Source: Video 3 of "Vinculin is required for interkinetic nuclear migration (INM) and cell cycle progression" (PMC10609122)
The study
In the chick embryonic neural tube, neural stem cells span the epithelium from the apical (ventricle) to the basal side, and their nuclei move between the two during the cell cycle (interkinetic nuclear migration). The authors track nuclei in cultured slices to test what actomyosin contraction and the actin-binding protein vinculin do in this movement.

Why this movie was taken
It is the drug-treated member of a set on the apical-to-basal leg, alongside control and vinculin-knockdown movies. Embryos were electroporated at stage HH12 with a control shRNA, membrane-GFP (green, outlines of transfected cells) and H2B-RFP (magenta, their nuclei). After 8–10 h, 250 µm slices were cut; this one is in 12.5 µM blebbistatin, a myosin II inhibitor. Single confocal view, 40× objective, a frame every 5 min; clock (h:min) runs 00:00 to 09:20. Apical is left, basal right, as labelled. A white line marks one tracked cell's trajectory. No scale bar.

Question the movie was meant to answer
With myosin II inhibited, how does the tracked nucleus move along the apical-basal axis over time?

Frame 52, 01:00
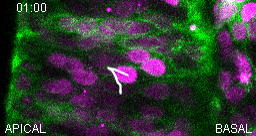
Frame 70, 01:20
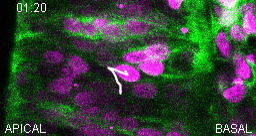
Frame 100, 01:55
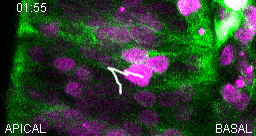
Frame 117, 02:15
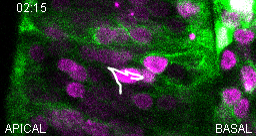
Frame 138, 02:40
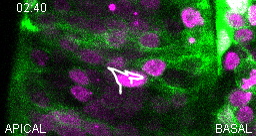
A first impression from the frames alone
A tiny chromatin-positive body shuttles back and forth and drifts apically farther than the tracked nucleus. Frames: a small intense body, also GFP-positive in early close-ups, sits near the basal edge from 01:00 to 02:55. It is seen farther apically from 03:55, then more basal around 06:05-06:35, apical at 06:50, basal at 06:55 and apical again by 07:10. By 08:25 it lies about two nuclear lengths apical of its start. Single shifts approach a nuclear length in 5-15 min, faster than the tracked nucleus's steps. Established: neuroepithelial cells can take up apoptotic debris, and small cargo can move on microtubules. Inference: the body may be engulfed debris carried bidirectionally, suggesting cargo transport works while bulky nuclei stall. It would be an accidental internal probe of what blebbistatin spares. Other small bodies nearby could be swapped for it, and the 06:55 jump coincides with a focal shift.

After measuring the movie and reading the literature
One chromatin speck shuttles in blebbistatin-treated neural tube
In one chick neural tube slice treated with a myosin-blocking drug, one small chromatin-marked speck jumped back and forth along the tissue's thickness for hours while the tissue and a neighbouring speck hardly moved; whether the drug matters, what the speck is and what moves it are untested.

The tests that would decide mechanism cannot be run on these files: there is no phagosome or membrane marker on the speck, no microtubule or dynein perturbation, no fast volumetric imaging, and no DMSO speck with a secure long track. So the claim that debris is carried by transport that blebbistatin spares is untested. What remains is a movement in one speck in one slice.

The first reader's single path is not safe. From 01:00 to 02:55 one speck (A) sits near the basal side. A second, larger speck (B) coexists with it earlier. A reaches a nucleus, and at 03:45 a somewhat smaller speck (D) emerges there. D could be A, B or neither. The reported GFP signal is no higher than its surroundings.

From 03:45 to 08:15, D does shuttle: 17 of 54 steps reach 10 px along the apical-basal axis, against 2 of 23 for A and 0 of 35 for neighbour C. Motion is axial (9.7 px rms against 3.5). Tissue flow, measured without the static overlay and with the speck masked, stays within 2 px, and large steps do not follow image change, apart from one at a focal jump. Brightness does not change more at large steps. Against a single moving body: a second speck lies in the lane in 5 of 55 frames, and positions show two weak peaks. I still favour real motion, at about 0.8. Sampling is too slow to see runs; positions decorrelate within 5 min, on top of an apical drift of 38 px.

Does it need blebbistatin? Unknown. In the DMSO movie V5, specks appear to shuttle along one dark lane, but only 8 steps are linkable, 1 of 8 reaches 10 px, and that one may be a swap. In DMSO movie V2 a speck is nearly stationary. Automatic linking found large links in all six movies, with no visible drug difference, but it includes noise.

Nuclear debris is the likeliest identity. Motor transport inside a cell and pushing by neighbours are both open. The nearest known results are bidirectional phagosomes in retinal pigment epithelium, actin-driven pushing of apoptotic targets in zebrafish epithelium and small phagosomes in macrophages. The source paper tracks nuclei only; Fig. 4B shows specks without comment, and Figs 5 and 6 and the review history do not treat them. Fig. 6 also shows that blebbistatin's effect on this leg is significant for mean velocity only. What is new is one example in chick neuroepithelium.

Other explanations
1. Separate bodies alternating in focus. For: a second speck (>0.4 of D's score) in D's lane in 5 of 55 frames; doublets at 04:30 and 07:35; z-sections 1.5 um apart; x positions show two weak peaks, about 156-164 and 176-184 px. Against: positions between the peaks are filled, steps are unrelated to decorrelation or brightness change (p=0.56, 0.47), C stays put. About 0.17 for D; for A, B and D joined into one by the first reader, about 0.65.
2. Extracellular fragment pushed by neighbours' actin protrusions ('epithelial arms'). For: known for apoptotic targets in zebrafish. Against: a different, early epithelium and its basal surface. About 0.25.
3. Cargo inside an unlabelled motile phagocyte. For: long jumps. Against: hours of reversals in one lane; no such cell visible, though it would be invisible if unlabelled. About 0.1.
4. Passive jostling by nearby nuclei or local cytoplasmic flow. For: local movement below the block size is not measured. Against: block flow <=2 px and C still. About 0.1.
5. Incomplete or photoinactivated blebbistatin. There is no myosin readout, so 'myosin II-independent' cannot be claimed from this movie.

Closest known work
Nearest, PMC8930850 (opened), review of retinal pigment epithelium: phagosomes move bidirectionally on apical-basal microtubules. Same: reversing axial motion of ingested material in an epithelium. Differs: markers, fast imaging, shed photoreceptor tips.
PMC13522565 (opened), zebrafish embryo epithelium: apoptotic targets moved by pushing protrusions; blebbistatin leaves wild-type clearance efficiency unchanged (target motion under the drug not seen in the passages read).
PMC5719076 (opened), macrophages: small phagosomes bidirectional and largely actin-based, large ones persistent, about 2 um/min.
PMC2791877 and PMC7538155 (abstracts only): nuclear movement in zebrafish retina.
Left as new: one example of chromatin debris shuttling in chick neuroepithelium in the presence of blebbistatin; nine searches found no such report.

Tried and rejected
First tissue-flow estimate included the static white line, which pins flow to zero; there step size correlated with image decorrelation at -0.46, falling to -0.15 on line-free, speck-masked blocks. D's last link dropped. V5 brightest-speck track after 03:15 switches bodies (steps to 105 px, rms 33) and is not used. My earlier reading of V5 as a decisive control is withdrawn: 1 of 8 steps >=10 px and possibly a swap. V5 does not differ from D (p=0.90) and differs from C (p=0.015), but n=8 has little power. Automatic linking across movies was not used to compare drug and control, as it includes noise peaks and V6, V7 gave only 13 and 4 links. Absolute speeds are not given: scale bars and stated pixel size disagree.

